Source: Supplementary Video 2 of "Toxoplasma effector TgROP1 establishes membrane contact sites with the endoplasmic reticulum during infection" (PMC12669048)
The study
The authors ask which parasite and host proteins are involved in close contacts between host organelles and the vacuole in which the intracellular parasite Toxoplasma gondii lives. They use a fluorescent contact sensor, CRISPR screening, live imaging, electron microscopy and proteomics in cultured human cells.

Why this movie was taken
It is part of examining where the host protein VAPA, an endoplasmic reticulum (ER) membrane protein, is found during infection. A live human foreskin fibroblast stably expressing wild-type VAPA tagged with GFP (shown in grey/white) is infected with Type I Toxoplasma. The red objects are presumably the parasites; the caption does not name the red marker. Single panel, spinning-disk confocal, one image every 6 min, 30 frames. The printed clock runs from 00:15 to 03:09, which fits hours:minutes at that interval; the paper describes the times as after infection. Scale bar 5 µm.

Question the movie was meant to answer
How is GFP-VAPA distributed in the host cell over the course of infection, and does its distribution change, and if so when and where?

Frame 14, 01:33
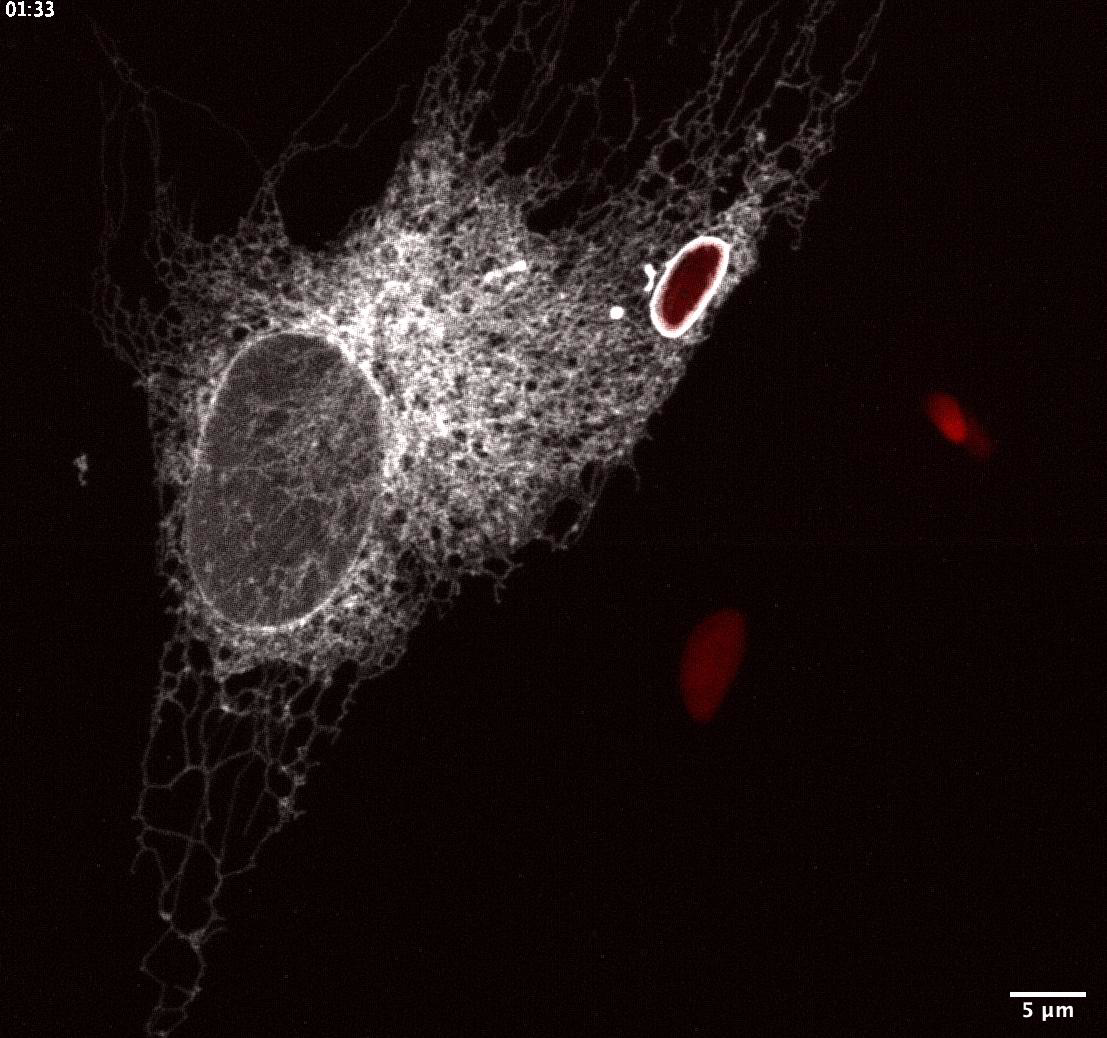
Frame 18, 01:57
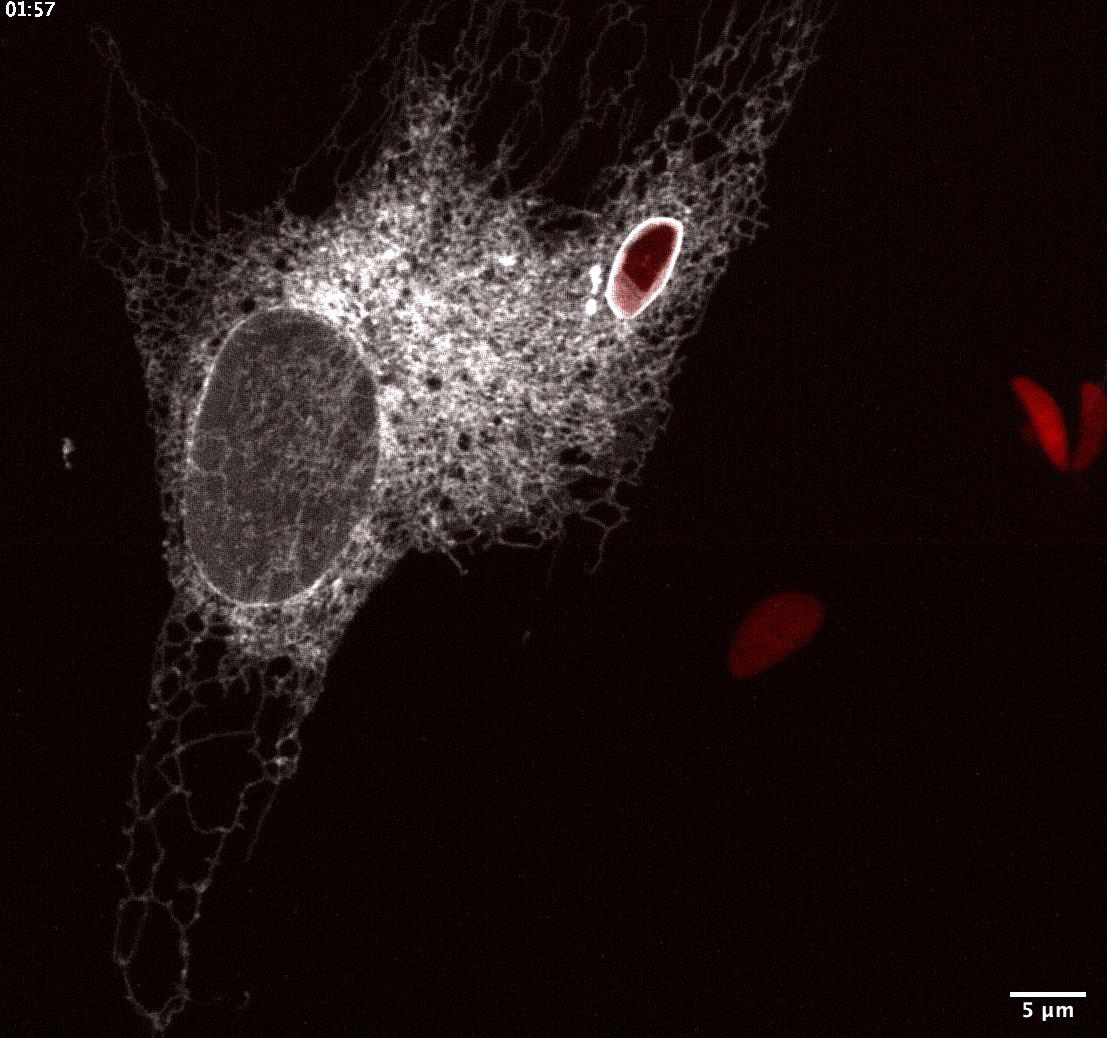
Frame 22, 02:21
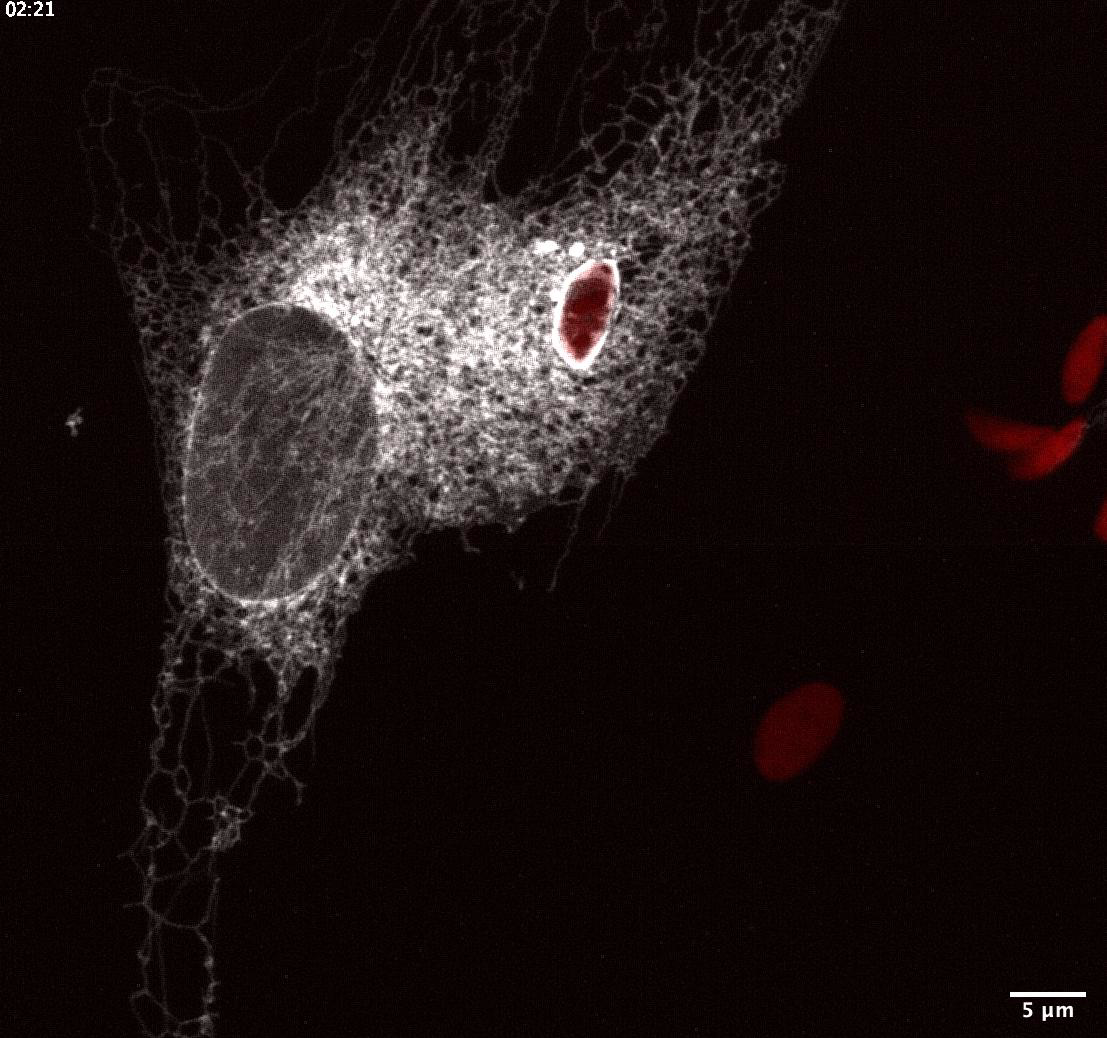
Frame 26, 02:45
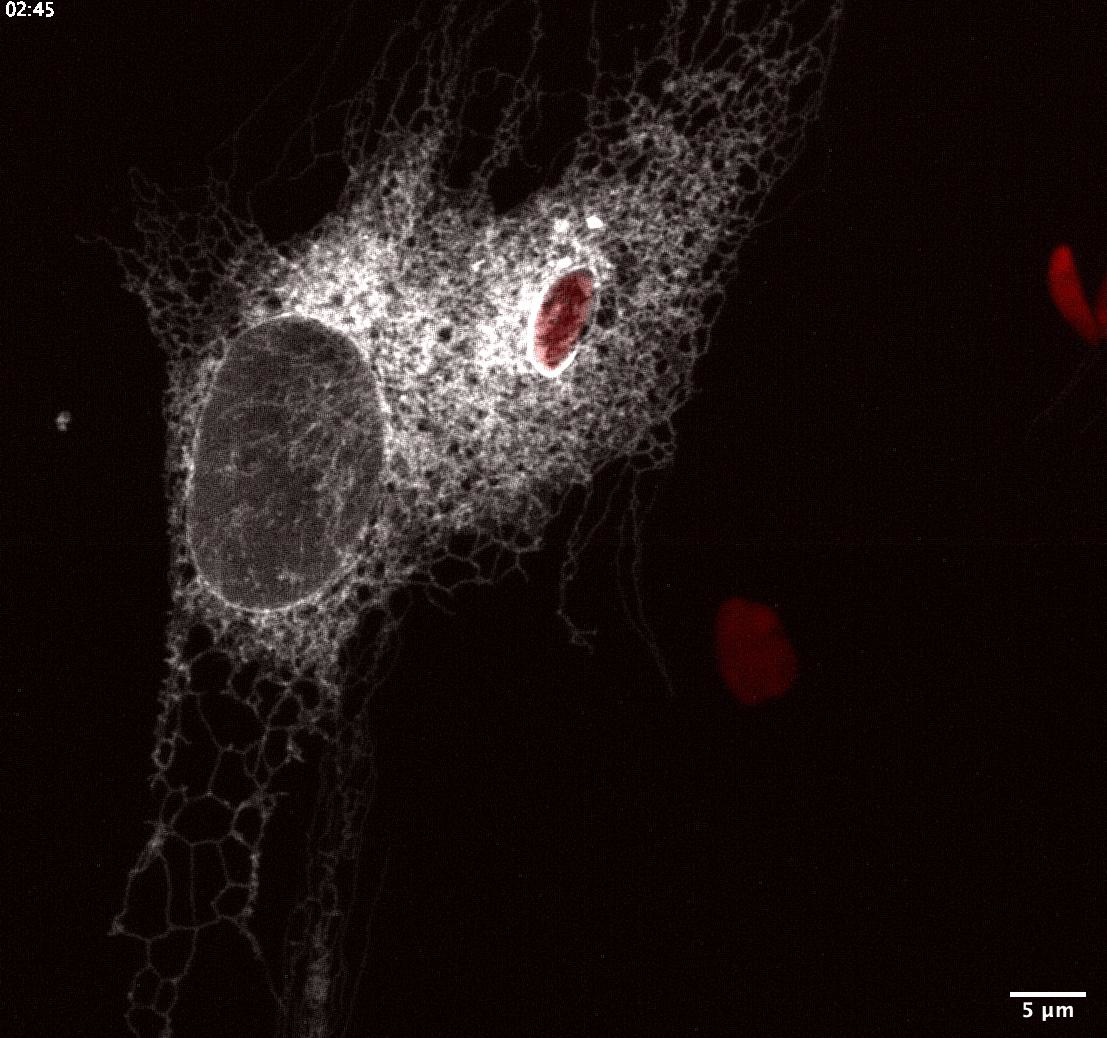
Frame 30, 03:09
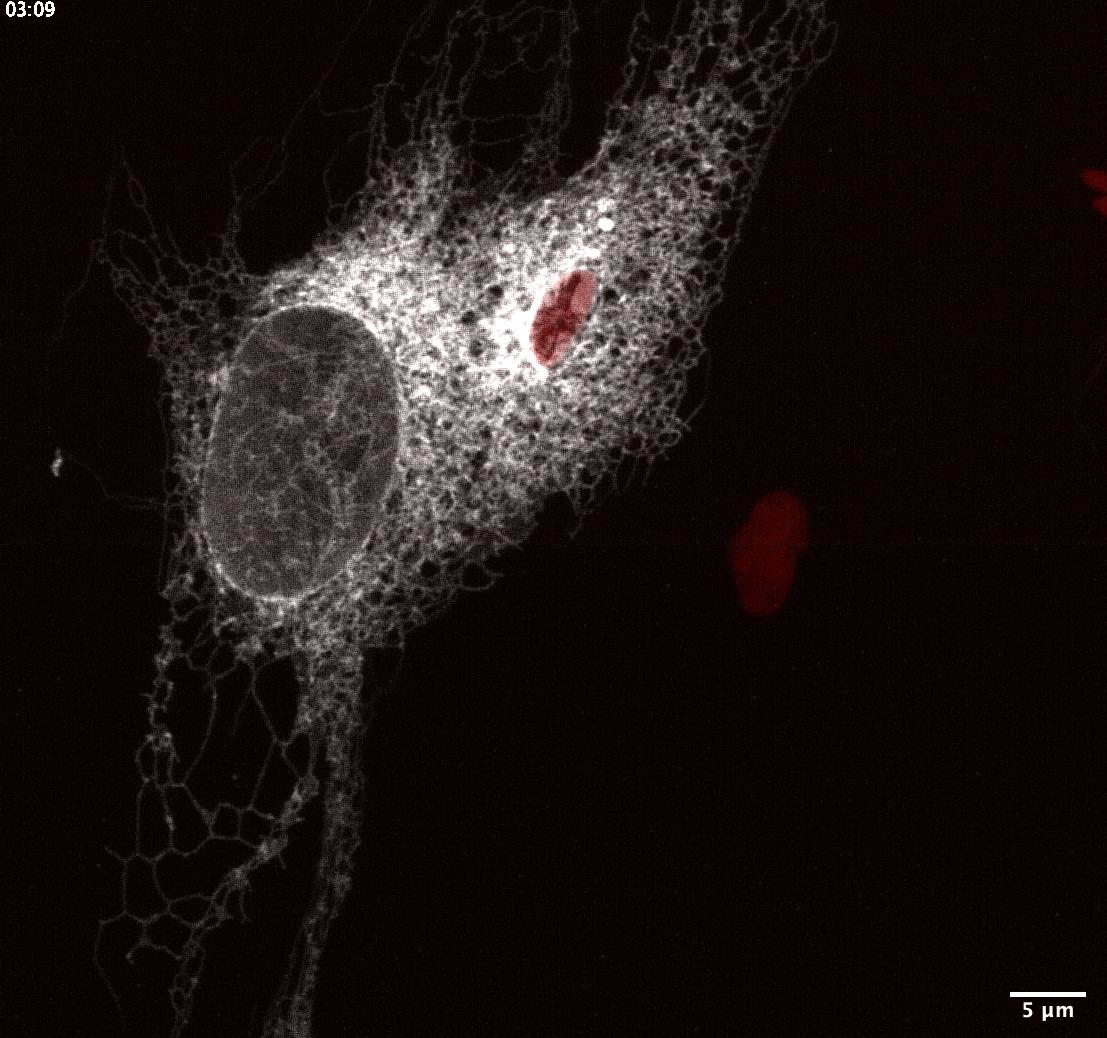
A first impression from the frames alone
The coat fades in a polarised order and survives longest on the leading side. Seen: the outer flank thins from 2:03, weakness reaches the outer pole by 2:33, and at 2:51 the outer rim is broken; the nuclear-facing side stays bright to 3:09. Thinning appears with a large inward step, long after the acquisition or display change at 1:27-1:33. Inference: contacts may be stripped by drag on the trailing side, or ER still bound in front may tow the vacuole. The notes treated movement and asymmetry separately; their shared polarity suggests a link. A slow tilt remains possible.

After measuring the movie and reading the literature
ER coat dims first on vacuole's outer side
In the one filmed Toxoplasma vacuole, the bright layer of host ER protein dimmed on the side facing away from the nucleus about half an hour before the nucleus-facing side blurred into dense ER, but one focal plane cannot show whether the layer was lost or the vacuole tilted.

The missing tests come first. This is one vacuole in one cell in one focal plane, without a vacuole-membrane marker, and the nuclear-facing rim is clipped throughout. No other movie of the paper shows ER. The one tilt test available did not favour coat loss: when the outer rim drops, the parasite's outer red edge broadens from 1.8 to 4.4 px while the nuclear edge stays near 3.4, as a sloping wall would give. The test is confounded, because a clipped coat itself sharpens that edge.

What is seen: the GFP-VAPA rim appears between 0:21 and 0:27 (Fig. 4c). The outer flank stays near clipping to 1:57, apart from a brief dip at 1:45, then falls from 241 to 190 at 2:03 and 146 at 2:45. By the end it cannot be told from ER sampled elsewhere. In 12 of 12 frames from 2:03 the weak sector is centred on the outer side, growing unevenly from 60 to about 150 degrees. Bleaching and display scaling do not fit.

The nuclear side keeps a distinct line to about 2:39. Afterwards contrast over adjacent ER is only 24-37 grey levels, a lower bound, so survival to 3:09 is not shown.

What is untested is the cause. In favour of drag, gap growth follows step size (Spearman 0.70 over 12 intervals, 0.61 without the first), and the gap lies opposite travel in 10 of 12 frames. But it lies opposite the nucleus in 9 of 12, and tilting during a step would give the same link. Towing by leading ER has no direct support. Further points for tilt are grey signal over the parasite, the reversible dip at 1:45, and partial recovery of integrated outer signal late on. The stable parasite outline speaks for some real loss.

Fading in time is known: ER association decreases as infection progresses, and the source Discussion says ER is seen most readily early and competes with mitochondria. Uneven ER coats are known too: MOSPD2 is patchy on type I vacuoles and excludes mitochondria. Against generality, most 3 h VAPA examples in the paper are near-complete rings.

What remains new is small: the order of dimming round one live vacuole, if it is not tilt. I put real local loss at 50% and tilt as main cause at 45%. Unclipped z-stacks with ER, mitochondrial and vacuole-membrane markers over many vacuoles would decide.

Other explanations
1. Tilt or section change (about 45% as main cause). For: outer red edge widening at frame 19; interior GFP median 8, 12, 31, 68 at frames 18, 19, 24, 28; sharp-edged grey patches inside; reversible dip at frame 16; integrated outer signal partly recovers. Against: stable outline; the edge test is confounded by clipping; later inner grey is similar on both sides.

2. Drag on the trailing side (about 12%). For: largest gap onset with the 2.84 µm step; frame-to-frame gap growth correlates with step size (Spearman 0.70, p 0.012, n = 12 intervals; 0.61, p 0.048 without frame 19); gap centre is within 45 deg of opposite-to-travel in 10 of 12 frames. Against: also within 45 deg of opposite-to-nucleus in 9 of 12, so the axes cannot be separated; gap width itself does not correlate with step (-0.41, p 0.18); frame 30 is 179 deg off; an outward step of 2.98 µm (frames 10-11) caused no visible loss, but clipped. The 12 intervals are one serially dependent vacuole, and tilting during a step would give the same correlation.

3. Leading ER tows the vacuole (about 5%). Untested; it already moved inward while bright all round (frames 3-10).

4. Crowding of bright ER makes late 'survival' (about 70% as contributor). For: nuclear-side ratio 1.18 in frames 27-30. Against: distinct rim in frames 19-25. ER density alone does not set the coat: early outer rim was clipped-bright with outside ER of 12-28.

5. Bleaching or display (<3%): step is at frames 13-14, loss is one-sided.

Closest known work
Nearest: PMC10732070 (opened, passages): ER association occurs early and decreases as infection progresses. Same direction; no live course or side. 

PMC12669048 (source, opened in passages): same movie; early ER contact, competition with mitochondria.

PMC10449529 (opened, passages): ER protein MOSPD2 is patchy round type I (RH) vacuoles; a patch of vacuole membrane has mitochondria or ER, not both. Fixed, mostly 21 h.

PMC11677533 (opened, passages): mitochondria move along host microtubules to the vacuole. No ER coat.

PMC11981147 (listed, not opened): VAPA gradually associates with Leishmania vacuoles; gain, not loss.

Left as new: only the order of dimming (outer before nuclear side) round one live vacuole, if not tilt.

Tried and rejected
Bleaching/display: percentiles flat within frames 2-13 and 14-30, one step at 13-14; cannot make a one-sided loss.

Field drift: positions taken relative to the nucleus (first seed off-centre, corrected); debris track used only as a check.

Rim/outside ratio alone: rejected as a coat measure because outside ER differs between flanks; random ellipses reach 2.6-4.8 at the 95th percentile.

My first-draft argument that the gap widens while the vacuole barely moves is withdrawn: gap growth goes with step size.

Red edge width as a clean tilt test: kept as contrary evidence, but confounded by clipping. Its printed label says 10-90; the code used 25-75% levels.

A check returned nothing, rerun as 12. Two nan values in a check are empty bins.

